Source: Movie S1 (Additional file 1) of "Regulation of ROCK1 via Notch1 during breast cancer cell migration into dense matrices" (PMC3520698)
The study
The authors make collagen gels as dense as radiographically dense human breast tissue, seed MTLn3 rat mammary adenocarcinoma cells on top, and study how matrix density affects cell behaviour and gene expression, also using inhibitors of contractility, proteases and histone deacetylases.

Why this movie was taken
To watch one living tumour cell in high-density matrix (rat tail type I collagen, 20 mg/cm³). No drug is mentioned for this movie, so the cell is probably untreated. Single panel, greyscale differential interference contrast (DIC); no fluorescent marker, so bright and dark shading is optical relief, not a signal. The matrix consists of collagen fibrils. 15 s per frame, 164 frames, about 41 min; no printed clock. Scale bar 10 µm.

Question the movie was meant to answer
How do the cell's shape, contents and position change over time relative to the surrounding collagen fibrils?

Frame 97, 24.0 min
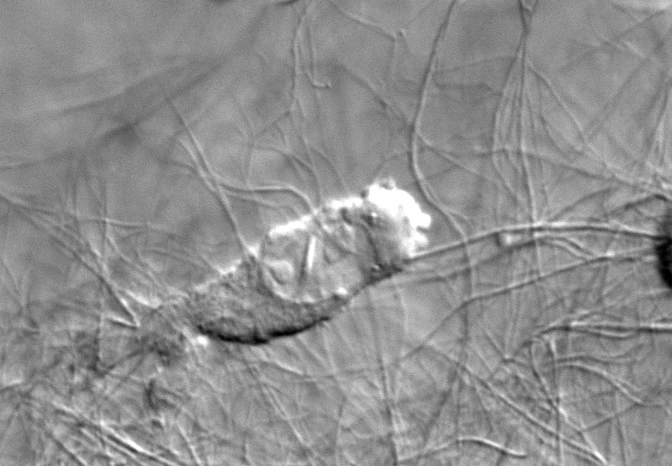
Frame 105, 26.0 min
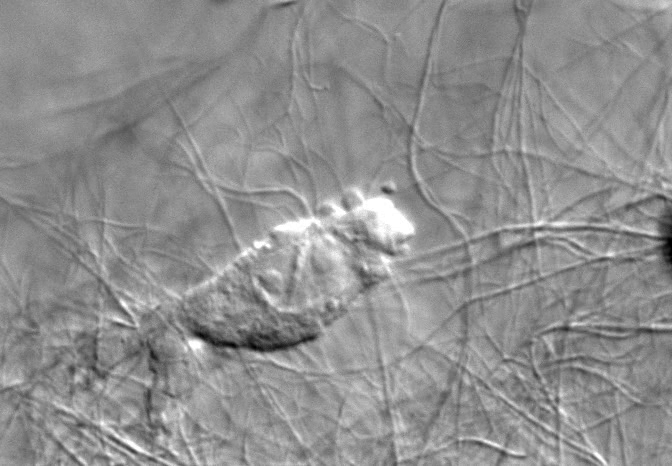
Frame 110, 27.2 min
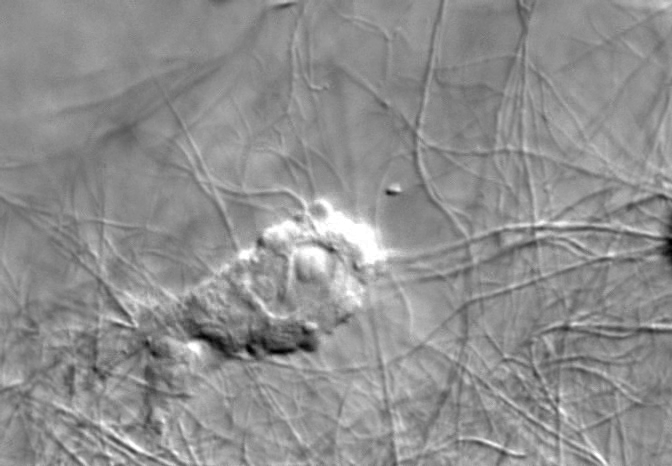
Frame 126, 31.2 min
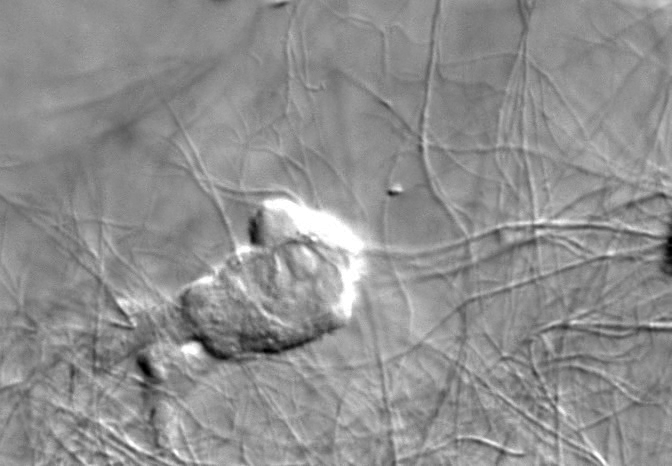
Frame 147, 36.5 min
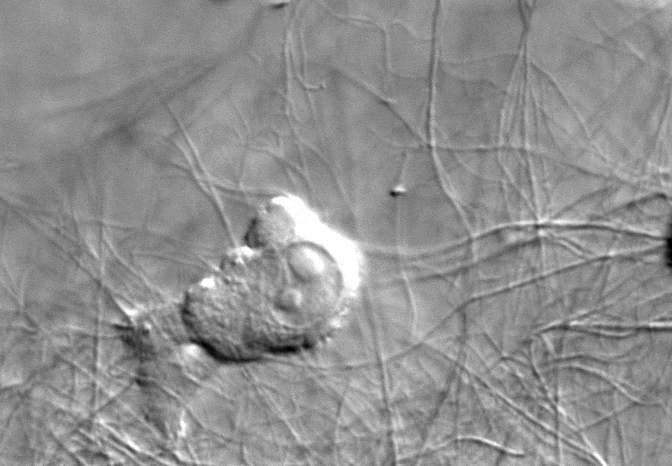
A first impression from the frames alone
The nucleolus-like bodies change sides relative to the crease, so simple rounding up does not explain the recovery. Seen: at 23-24 min one round body lies ahead of the sharp crease, and a second becomes clear behind it by 26 min. The leading one fades by about 27 min. From 34 min two round bodies lie together in the rear, rounder compartment, behind the place where the crease had been, and a separate curved border lies ahead of them. The leading body must have passed back across the fold, the nucleus must have rotated or unfolded in 3D, or the later second body is a different nucleolus that came into focus. Established: nuclei can rotate in migrating cells, and nucleoli generally move with the surrounding chromatin. Inference: the nucleus may roll or turn inside out along its fold after the squeeze.

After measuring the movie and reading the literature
Nucleoli shift focus; none seen crossing the crease
In one tumour cell whose nucleus recovers from squeezing into dense collagen, one dense spot fades in front of a nuclear crease and another later appears behind it, but a third stays behind the crease throughout and no spot is seen to cross.

First the limits: this is one cell in one focal plane, the second movie is the same file content, and there is a gap of about 15 frames in which neither of two key bodies can be followed.

The reader saw round bodies on both sides of a crease in a recovering nucleus, then two together behind it, and inferred that the leading one changed sides or that the nucleus rolled. The bodies are real; the change of sides is not seen. Of three bodies, none is seen to cross.

Frame-by-frame viewing shows A in the front lobe from about frame 85, B coming through the constriction behind the crease at about frames 95-98, and C appearing behind the crease at about frames 127-134. The late pair is B and C. B lies 15-24 px behind the fitted crease in all 42 frames from 93 to 134, and twelve tracking settings end within 3 px of each other at the last frame. A stays 23-29 px ahead until it is lost. C is only 1.5 px behind when first measured, then 4.5-8.5 px.

A fades rather than visibly crosses: its response falls from 0.59 at frame 106 to 0.01 at 112. C rises from near zero at about frame 124 to 0.73 at 133. Background fibrils keep their sharpness, so the change probably lies in the nucleus, not the stage focus (inference). The simplest reading is that A and C are different nucleoli, one leaving and one entering the plane. I put this at about 65%.

What counts against it: the crease tilts by 15-20 degrees near frame 113, in the sense that would carry A towards C. I also planted artificial crossings in the gap. The real data score 0.32 and full-contrast crossings 0.38-0.43, but crossings at 50% contrast score no higher than the real data. So a crossing in sharp focus is weakly disfavoured, and a dim one is untested. A 3D roll therefore remains possible, as does new assembly or fusion of nucleolar material, which is published for confined breast cancer cells.

A two-lobed outline is visible before passage (frames 36-60) and again from about frame 134, so the crease may be the groove between lobes rather than a new fold (inference).

The source paper shows this cell in Figure 2C and describes the nucleus squeezing past fibrils; the passages and panels examined mention no nucleoli or crease. Nuclear grooves at collagen fibres, rounding recoil and wrinkles are known. Nothing new is demonstrated; a z-stack with nucleolar and lamin markers would be needed.

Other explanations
1. A and C are one nucleolus, carried round by a 3D roll or rotation of the nucleus, out of focus for about 4 min. For: A goes before C comes; path of about 34 px (about 3.7 um, scale estimated from the bar); crease tilt changes by 15-20 deg in the right sense; planted crossings at 75% contrast or less mostly could not be told from the real data. Against: C lies about 50 deg from A's last direction; B stays in focus; an in-focus crossing at full contrast would have scored 0.38-0.43 against 0.32 in the real data. About 23%.
2. A disperses or fuses and C forms or grows anew. For: granular start of C; published nucleolar fusion and fission in confined cells. Against: a focus change gives the same picture. About 8%.
3. A or C is a vesicle or relief over the nucleus. For: no marker. Against: same shading polarity as B and motion with the nucleus. About 4%.
4. B is the original leading body and crossed back: excluded by tracking from frame 102 on, and by its visible emergence behind the crease.

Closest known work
Nearest: PMC11574006 (opened): breast cancer cells in 2 um channels; nucleoli deform, fuse and split, condensates form preferentially in the trailing half. Same: nucleoli followed through a squeeze. Different: fluorescent marker and channels; no account of sides of a crease in the passages read.
PMC9376816 (opened): nuclei form deep transient invaginations around posts and single collagen fibres. Same: a local groove in a moving nucleus. Different: nucleoli not covered in the passages read.
PMC6627020 (opened): nuclei recoil and round up after collagen pores. Same: rounding recovery. Different: no nucleoli in the passages read.
PMC12867410 (opened): review; wrinkles as excess lamina that unwrinkle in passage; cites work on dynein and microtubule nuclear rotation.
PMC3520698 (source, opened).
Left as new: nothing demonstrated; only an untested possibility of a 3D roll in one cell.

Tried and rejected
Polar kymograph about B: no clear A-to-C streak; the mid-angle signal at frames 120-128 coincides with the crease's bright stripe.
Best-path search for a crossing, whole nucleus: real 0.463, at the 38th percentile of random endpoint pairs; but a planted full-contrast crossing gave only 0.493, so this version is uninformative.
Same search restricted to the A-C corridor away from B: real 0.318; planted crossings 0.300-0.321 at 25-50% contrast, 0.308-0.361 at 75%, 0.379-0.434 at full, 0.524-0.581 at 150%. It weakly disfavours only an in-focus crossing.
Granule control withdrawn. Tracks of A after about frame 112 and C before about 127 lock on to rim or texture and were discarded. Searches for nuclear rotation with nucleolar landmarks gave no closer match.

